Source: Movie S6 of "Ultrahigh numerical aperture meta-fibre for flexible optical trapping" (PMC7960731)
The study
The authors 3D-print a tiny flat lens on the end of a single-mode optical fibre, so that red laser light (660 nm) leaving the fibre is focused tightly in water. They test what this light does to freely diffusing 2 µm silica beads and to bacteria.

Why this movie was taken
It is the close-up of the test on a living object, a single Escherichia coli bacterium in a water-filled chamber with the laser focus on it (power in the focus up to 37 mW). The strain is not given. It is imaged from the side with a home-built microscope in transmitted 455 nm light, with no fluorescent marker; grey levels are image contrast only. The low-angle illumination gives objects a halo. Single panel, cropped tightly; no clock, scale bar or label is printed. The caption gives a span of about 1 min, but the frame interval and playback speed of this file are not stated.

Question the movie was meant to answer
How do the position and orientation of the bacterium behave over time at the laser focus?

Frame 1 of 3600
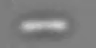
A single *Escherichia coli* cell sits in water with the laser focus on it. The cell is a rod held in shape by a stiff peptidoglycan wall between two membranes, around a cytoplasm crowded with protein, RNA and DNA. That crowding gives it a slightly higher refractive index than water, which makes it visible here without a label and lets a light gradient pull on it, while scattered light pushes it along the beam. At this size, drag overwhelms inertia and thermal collisions constantly shift and turn the body. Motile strains add thrust from rotary flagellar motors, but the strain is not given and flagella are too thin to see here. The movie asks how these influences balance in the cell's position and orientation.

At this moment the rod lies side-on, both poles resolved, its long axis nearly in the image plane and roughly four times its apparent width, although the halo blurs its true outline. Midcell is dimmer than the two ends, with a shallow indentation along one flank. This could be an early division constriction or a slight bend, but uneven illumination could also produce it. One frame cannot show whether the cell is held, swimming or drifting, nor whether it is viable, and the beam axis is not marked.

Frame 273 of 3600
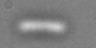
The bacterium stays in place and keeps its heading, as expected if optical forces return it to the focus after each thermal kick. The rod rocks by a few degrees, one pole dipping and then the other, and slides back and forth along its axis over about a tenth of its length. There is no net turn, and only a slight sideways creep of about 2% of its length. If the file spans the captioned minute evenly, this interval is about 4.5 s, long enough for a free cell this size typically to diffuse a micrometre or more and turn by tens of degrees. The residual jitter argues against rigid attachment, though a loose tether remains possible. Rods in single-beam traps usually align with the beam [PMC6911073], so this cell probably does too. No swimming is evident, but confinement could mask weak thrust.

The indentation persists on the same flank while the opposite side bows slightly outward, which favours a gentle bend over a division constriction, although oblique lighting could still contribute. A blurred object drifts past one pole in about 0.6 s (frames 157-193) without dislodging the cell.

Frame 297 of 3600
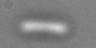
The bacterium stays confined while its pose keeps fluctuating. One pole rises and the other dips, reversing the slight tilt; the rod then levels and tips back to a few degrees the original way. It also slides back and forth along its long axis, ending displaced by only about a twentieth of its length. If the file spans a minute evenly, this takes about 0.4 s, and the first tilt reversal under 0.1 s. Thermal collisions alone could turn a cell this size by several degrees that fast, so no flagellar thrust is needed. The interval is too brief to test confinement by itself, but it extends the earlier hold.

The inward curve stays on the same flank. A freely rolling bent cell should typically turn that curve out of profile within a few seconds, so either roll is restrained too, perhaps by the trap or a tether, or fixed oblique lighting creates the curve. My earlier preference for a true bend was therefore too strong.

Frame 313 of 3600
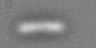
The bacterium keeps wobbling within its confinement, and turning and sliding do not change together. The rod first swings through about 6°, with the pole that had dipped rising slightly above the other, mostly within the first three frames while the centre barely shifts. It nearly levels, then settles at about 3° in the new direction. Later, between roughly frames 305 and 310, the whole cell slides lengthwise by around a twentieth of its length, then pauses.

If the file spans a minute evenly, the interval lasts about 0.27 s and the swing about 0.05 s. Thermal collisions could produce both: a rod this size typically turns by several degrees and diffuses 0.1–0.2 µm in such times. The lack of coupling fits random kicks better than steady flagellar thrust, though one brief slide cannot exclude a weak push. Optical forces probably limit the excursions, but recovery from this slide is not yet visible.

The inward curve stays on the same flank through the tilt reversal, so no roll is evident; its cause remains open.

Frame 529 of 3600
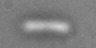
The bacterium keeps moving back and forth along its long axis while its heading stays restrained, as expected if the trap holds it more softly lengthwise than in angle. Its centre is about 12% of the cell length forward at frame 457, back by a tenth at 481, and forward again at 529, with most of that last slide made in about 0.2 s. The tilt reverses repeatedly within about 2-4° either way, and at frame 529 the pole leading the slide dips.

If the file spans a minute evenly, this takes about 3.6 s, when a free cell would typically diffuse a micrometre or more and turn by tens of degrees. The repeated reversals fit thermal wandering in a shallow optical well better than constant thrust or one-way drift of the focus. Single-beam traps are usually weakest along the beam, so the cell is probably aligned with it.

Between about frames 445 and 493 a large, strongly blurred object sweeps across the view, passing at another depth. The rod looks brighter around frames 463-469 and then returns to its usual contrast, so overlapping light rather than any change in the cell best explains it. The cell is not carried along.

The inward curve keeps facing the same way, strengthening the case for restrained roll or a lighting effect.

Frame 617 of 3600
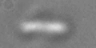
The bacterium now recovers most of its earlier lengthwise displacement, as expected from a soft restoring force along its axis. By frame 544 the body has slid back by nearly a tenth of its length, opposite to the previous slide. It then hovers within a few percent of that position. If the file spans a minute evenly, the return takes up to 0.25 s and the whole interval about 1.5 s. Thermal motion alone could cause one return of this size, but the hovering that follows favours optical restraint and weakens steady thrust or one-way drift of the focus. The dipped pole rises until the rod is nearly level, dips again by about 3°, then levels.

Near the end, a blurred, elongated object, possibly another bacterium, appears beside the cell without displacing it appreciably. The inward curve persists until then but looks shallower in the last frame; overlap with this object's halo could explain that, as could a slight roll.

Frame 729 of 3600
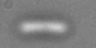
The bacterium keeps its average position and heading, yet makes one of its largest turns so far and undoes it at once. At frame 643 one pole dips by about 7°, while six frames earlier and six frames later the rod is almost level. If the file spans a minute evenly, the swing and its reversal take at most 0.1 s each. A thermal kick could turn a rod this size that far that fast, and the prompt return fits an optical torque that restores alignment. Otherwise the tilt stays within about 3° either way.

The cell also slides along its axis by about 6-7% of its length by frame 673, is back near its starting place by frame 691, then overshoots to about 5% the other way at 697 before sliding back by about a tenth. These reversals give no sign of sustained swimming thrust.

The blurred passer-by crosses the rod's image and lies beyond the opposite flank by frames 625-637. It is gone by frame 654, neither captured nor displacing the cell, probably because it passed outside the focus at another depth. The inward curve returns as it moves off, so halo overlap, rather than the roll I suggested, best explains the shallower look at frame 617.

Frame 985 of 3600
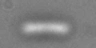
The bacterium wanders around the same position and heading, and its looser axis is again the long one. Its centre covers about 12% of the cell length along the body, crossing its average position about four or five times a second. Individual moments, such as about 2-3% back at frames 811 and 859 and about 6% forward at 985, are samples of this fast jitter rather than one slow creep and return. The centre shifts sideways by only a few percent, which supports a trap that is softer along the body than across it.

If the file spans a minute evenly, the interval is about 4.3 s. Excursions in both directions suit thermal kicks against optical restraint better than steady flagellar thrust. The tilt reverses within about 2-4° either way, only loosely following the lengthwise position, which is weak evidence for coupling.

The inward curve keeps facing the same way, so roll still looks restrained, or the lighting creates the curve.

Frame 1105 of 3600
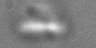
The bacterium stays confined while a second body passes close to it or across the line of sight. Before that, the rod slides lengthwise by about 7% of its length by frame 1025 and hovers near there, then jumps forward by a similar amount at frame 1081 and back by about a tenth by 1093. One pole dips by 2-3° around frame 1045, and the other by about 4° at frame 1075. These modest, reversing movements still fit thermal kicks against optical restraint.

The newcomer enters beyond one flank around frames 1085-1087, and by frame 1105 its blurred, elongated image overlaps the rod. It is probably another bacterium at a different depth. The trapped cell now looks brighter, with an off-centre pinch and one fainter pole. If the file spans a minute evenly, this takes at most 0.33 s, far too fast for *E. coli* septation, which takes minutes. Overlapping diffraction patterns best explain the pinch, though a slight out-of-plane tilt could also dim the pole. The cell is not visibly ejected, but one frame cannot show whether the two touch or whether the newcomer is being drawn into the focus.

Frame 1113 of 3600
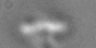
The second body crosses the trapped bacterium's image without carrying it away. Its blurred pattern now lies mostly beyond the opposite flank, while the trapped rod's two ends stay almost where they were. So the newcomer is not being held at the focus, and it probably passes at a different depth, although brief contact cannot be excluded.

The off-centre pinch has gone and the rod looks arched instead, with one end lower by perhaps 5°. If the file spans a minute evenly, this takes about 0.1 s. A stiff peptidoglycan wall should not bend visibly that fast under the piconewton forces typical of such traps, so overlapping diffraction patterns again explain most of the shape, perhaps with some real tilt.

The newcomer covers roughly a third of a rod length in about 0.13 s, faster than diffusion would typically carry a bacterium. The earlier passers at about frames 157-193 and 601-637 crossed toward the same flank at a similar pace. That fits a shared flow or settling through the chamber better than independent swimming. The trapped cell barely shifts while its neighbours are swept past, as expected if the optical force balances the drag on it.

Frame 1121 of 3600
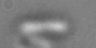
The trapped bacterium regains its straight, side-on form as the second body's pattern moves off it. By frame 1117 the arch has gone without the rod leaving its place. A walled cell would not be expected to unbend and straighten so abruptly, so this supports overlapping diffraction patterns as the source of the arch. Part of the earlier 5° tilt was probably the same artefact.

The rod still moves a little, staying within a few percent of one lengthwise position while its tilt goes to about 2° one way and then 2-3° the other. Thermal kicks against optical restraint can explain this.

The newcomer keeps receding beyond the same flank at about the pace with which it arrived, its blurred band now slanting away from near one pole. It neither slows at the focus nor lines up beside the trapped cell, so the occupied trap does not visibly draw it in. Its even, one-way passage continues to fit carriage by flow or settling, though brief contact remains possible.

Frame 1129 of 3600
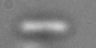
The trapped bacterium keeps its place and heading as the second body separates from it, so the encounter ends with neither capture nor sticking visible. By about frame 1126 a continuous dark halo lies between the two where the newcomer's band had run up to one pole, and by frame 1129 only part of its blur remains in view, farther from the flank. The newcomer goes on receding in the direction in which it arrived. The whole crossing takes about 0.6-0.7 s if the file spans a minute evenly, a steady transit that fits a shared flow or settling better than diffusion.

The rod's poles stay within a few percent of a cell length along its axis, while the pole that was 2-3° low rises until the body is nearly level, within its usual thermal wobble. Some of that tilt may have been halo overlap. The shallow inward curve at midcell remains once the overlap clears, so the passer-by did not create it.

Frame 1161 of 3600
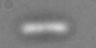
The trapped bacterium is alone again and still confined, so the encounter has left no lasting displacement or visible attachment. The second body is out of view by frame 1134, which supports passage rather than capture.

The rod keeps wobbling. One pole dips by 2-3° by frame 1145, then the tilt reverses within five frames and settles at about 2° the other way. If the file spans a minute evenly, that reversal takes about 0.08 s, fast but ordinary for thermal kicks.

The cell also shifts sideways by 3-4% of its length, mostly after frame 1145, while moving only about 2% lengthwise. This qualifies my picture of a trap softer along the body: transverse wandering can briefly exceed axial wandering, so the difference holds only on average. Thermal motion probably suffices, though a small drift of the focus or flow could contribute.

The inward curve still faces the same way after the tilt reversal, so no roll is evident.

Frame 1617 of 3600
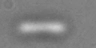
The bacterium remains confined with the same heading over the longest interval so far. It shuttles along its axis over about 15% of its length, crossing its average position about four times a second, with individual slides of up to about 9% in 0.1 s. If the file spans a minute evenly, the interval is about 7.6 s, when a free cell this size would typically diffuse about 2 µm and largely lose its original heading.

The rod's tilt reverses repeatedly within about 3° either way, ending nearly level.

The cell also wanders sideways, but much more slowly. It moves by about 5% of its length over several seconds to a maximum near frames 1465-1489, then recovers more than half, ending about 2% from where it began. Thermal motion across the trap appears only as a jitter of about 1% that is lost within 0.1 s. A slow movement of the fibre, its focus or the stage therefore probably carries the whole well sideways, with the cell following it.

Neither sustained thrust nor escape is evident. The inward curve still faces the same way, so any roll is restrained or the lighting creates it.

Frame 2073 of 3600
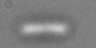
The bacterium is still held by what behaves like a soft restoring force, with broadly the same heading. It keeps shuttling along its axis over about 15% of its length, crossing its average position about four times a second. The displacement of about 7% seen near frame 1769 and the return by 1845 are two moments of this faster movement. The fast sideways jitter is only about 1%, consistent with looser confinement along the body, on top of a slow sideways shift of roughly 1-2% in the direction of the earlier drift. If the file spans a minute evenly, the interval is about 7.6 s, and such frequent returns argue against sustained thrust.

The tilt reverses many times within about 4° either way, and no one direction lasts. The rod's apparent length changes little and both poles remain similarly distinct, so no large turn out of the image plane is evident either. The inward curve still faces the same way, leaving restrained roll or a lighting effect open.

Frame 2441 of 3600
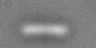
The bacterium keeps exploring the same well along its axis. Its centre covers about 16% of its length and crosses its average position roughly three times a second. Single slides can be fast: between frames 2245 and 2257 it moves by about 11% in 0.2 s if the file spans a minute evenly. Diffusion could carry a cell this size that far, and the repeated reversals again fit optical restraint better than a one-way push.

The tilt reverses within about 3° either way. The body also shifts slowly sideways by about 2-3% of its length by frame 2441, without yet returning, continuing the gradual movement of the well seen earlier.

The inward curve faces the same way throughout. In running *E. coli* the body rolls at about 10 Hz as its flagella turn [PMC10739816], so a real bend would repeatedly turn out of profile. If the bend is real, active motors are therefore unlikely; if lighting creates it, the curve says nothing about them.

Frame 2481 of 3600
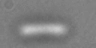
The bacterium makes one of its largest quick slides so far and starts back at once, as expected from thermal kicks in an optical well that is soft along the body. It is about 5% of its length forward by frame 2461, slides back by roughly 12-13% by frame 2474, then regains about 5% by frame 2481. If the file spans a minute evenly, the long slide takes about 0.22 s and the partial recovery about 0.12 s. Diffusion could carry a cell this size that far, so neither movement needs flagellar thrust.

The heading also swings but stays bounded: one pole dips by 2-3° at frame 2454, then rises about 5° by 2461, and the rod is almost level by 2468. At frames 2448 and 2454 the cell holds nearly the same lengthwise position with opposite tilts, which weakens the coupling I considered at frame 985. The inward curve survives both tilts on the same flank, so no roll is evident.

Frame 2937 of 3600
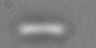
The bacterium remains held in its well and looks physically intact after what would be about 49 s of recording, if the file spans a minute evenly. Its length barely changes, and there is no abrupt loss of contrast of the kind lysis would produce by releasing cytoplasm and lowering the refractive index that makes the cell both visible and trappable. The cell does look about 15% dimmer than at the start, but very gradually. A plain silica bead held in the same set-up dims by a similar amount, so slow defocus or illumination drift explains this better than a change in the cell. This does not establish viability. With 1064 nm light, *E. coli* in a stationary trap began to lose growth above about 8 J [PMC6911073]; up to 37 mW for 49 s is at most about 1.8 J, but 660 nm light may act differently, and growth in a minute would be too small to detect here.

Over roughly 7.6 s, the cell shuttles over about 12% of its length along its axis, crossing its average position about four times a second, and its tilt reverses within about 3-4° either way. Sideways it recovers slightly. Thermal wandering against optical restraint still suffices.

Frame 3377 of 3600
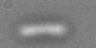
The bacterium is still held after what would be about 56 s, and it makes two of its largest, fastest slides. Between frames 3163 and 3169 it moves back by about 12% of its length in roughly 0.1 s. It reaches its farthest point back at 3241 and is about 12% forward again by 3259, roughly 0.3 s later. Over the interval its centre covers about 17% of its length. Diffusion could produce slides of this size, and the prompt reversals show no sustained thrust or escape.

Position and tilt vary together loosely here. The pole leading the slide tends to dip when the cell is forward, as at 3163 and 3259, and the opposite pole dips by about 3° at 3241, when the cell is back. A slightly asymmetric optical well could couple sliding to tilt, because a displaced rod would feel unequal forces at its ends. This partly revives the link I discounted at frame 2481, though the correlation is weak.

Another blurred body drifts past one pole around frames 3103-3139, toward the same flank and at a pace similar to the earlier passers, and the trapped cell is not carried along. The inward curve keeps facing the same way, and neither length nor contrast drops abruptly, so there is no obvious sign of lysis.

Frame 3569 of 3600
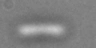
The bacterium is still confined close to its usual place and heading near the end of the recording, about 59.5 s in if the file spans a minute evenly. Over this 3.2 s interval it makes fast slides along its axis in both directions. It moves about a tenth of its length forward between frames 3469 and 3475, in roughly 0.1 s, and is back by a similar amount by 3493-3499. It then swings forward and back several more times and ends about 2-3% beyond its start on the other side. Movement through and past the start fits thermal kicks in a soft optical well, with no sustained thrust or escape.

The link between sliding and tilt that I partly revived now looks weak. The rod swings through 7-8° between frames 3409 and 3415 while its centre barely moves, is nearly level at its greatest displacement, and shows opposite tilts of about 1-2° at nearly the same position in frames 3505 and 3537. Rotation and sliding therefore look largely independent.

The inward curve keeps facing the same way, still leaving restrained roll or lighting unresolved. The intact outline shows no sign of lysis but cannot establish viability.

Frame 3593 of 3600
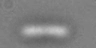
The bacterium is still held at the focus as the recording closes, and sliding and turning again happen separately. The rod's tilt reverses by about 4° between frames 3577 and 3581 while its centre hardly moves lengthwise. The cell then slides by about 6% of its length by frame 3589 with that tilt unchanged, and pauses while levelling by frame 3593. This supports the independence noted at frame 3569. If the file spans a minute evenly, the reversal takes about 0.07 s and the slide 0.13 s, both within reach of thermal kicks; return from this slide is not yet visible.

Over the whole record, the cell stays within a small fraction of its length and several degrees of one heading, as expected of a rod aligned and held optically. The movie shows no release with the laser off, so a loose tether cannot be strictly excluded. Viability, motor activity and the cause of the persistent inward curve also remain open.

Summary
*E. coli* is a stiff-walled rod whose cytoplasm refracts light slightly more than water. A focused beam can therefore draw it in and align it, while thermal collisions keep shifting and turning it. Here one cell stays at the focus from first frame to last, about 60 s if the file spans the captioned minute evenly. It rocks by a few degrees, once by about 7° (frame 643, about 11 s), and shuttles along its axis within about 17% of its length in all. Its fastest slides cover about 12% in 0.1-0.2 s (frames 2461-2474 and 3163-3169, about 41 s and 53 s). Lengthwise position is forgotten within about 0.2 s and tilt within 0.1 s. Sliding and turning are largely independent. Blurred bodies pass at about 3, 8, 10, 18-19 and 52 s (frames 157-193, 445-493, 595-637, 1085-1134 and 3103-3139) without displacing or joining it.

The fast jitter is about three times larger along the body than across it. On top of it, the cell shifts slowly sideways by about 9% of its length on average, mostly between frames 1121 and 2441, while its average lengthwise position changes by only about 3%. A silica bead held in the same set-up drifts the same way, so movement of the fibre, focus or stage probably explains this.

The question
The bacterium keeps its place to within a small fraction of its length and its heading to within several degrees, apart from the slow sideways shift. Frames 1, 617, 1121, 2441 and 3593 show this, and frames 529-617, 637-649 and 2461-2481 show recovery from slides and a turn. A free cell would typically diffuse several micrometres and lose its heading within a minute, and the free bodies nearby are swept past in well under a second.

This movie alone shows no capture, laser-off release or beam direction. A companion movie of a trapped *E. coli* fills part of that gap: the rod points along the fibre axis, within a few degrees, and follows the fibre whenever it is moved. Optical trapping is therefore much the best explanation, with the body aligned along the beam as known for rods in single-beam traps [PMC6911073]. Roll and small out-of-plane tilts remain unmeasured.

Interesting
1. The inward curve at midcell faces the same way almost throughout, beside a dimmer midcell. It could be a bent or early-dividing cell with restrained roll, or an effect of oblique lighting. The trapped cell in the companion movie shows no such curve in the same orientation, which favours a real feature of this cell, or of its roll angle, over lighting alone. Confidence is modest. Rotating the illumination, or labelling the membrane and FtsZ, would separate these.

2. The cell shows no sustained thrust. A trapped silica bead, which has no motor, jitters in the same way, more along the beam than across it and with the same loss of memory within 0.2 s, so nothing here needs flagella. The cell could be non-motile, have motors stopped by light or low energy, or swim too weakly to escape. I am fairly confident that strong thrust is absent, but not why. Comparing motile and motor-deficient strains, with labelled flagella, laser-off release and later growth tests, would address motility and photodamage.

3. Every passing body crosses toward the same flank at a similar pace, and free objects in the companion movie also drift together. Flow or settling in the chamber, rather than swimming, probably carries them, so the trapped cell is being held against drag. The body at frames 1085-1134 crosses the trapped cell's image and leaves; it may have passed at another depth, or the occupied focus may not have pulled strongly enough. I am confident no lasting attachment occurred, but unsure about brief contact. Three-dimensional tracking of many encounters, with the trap empty and occupied, would test this.

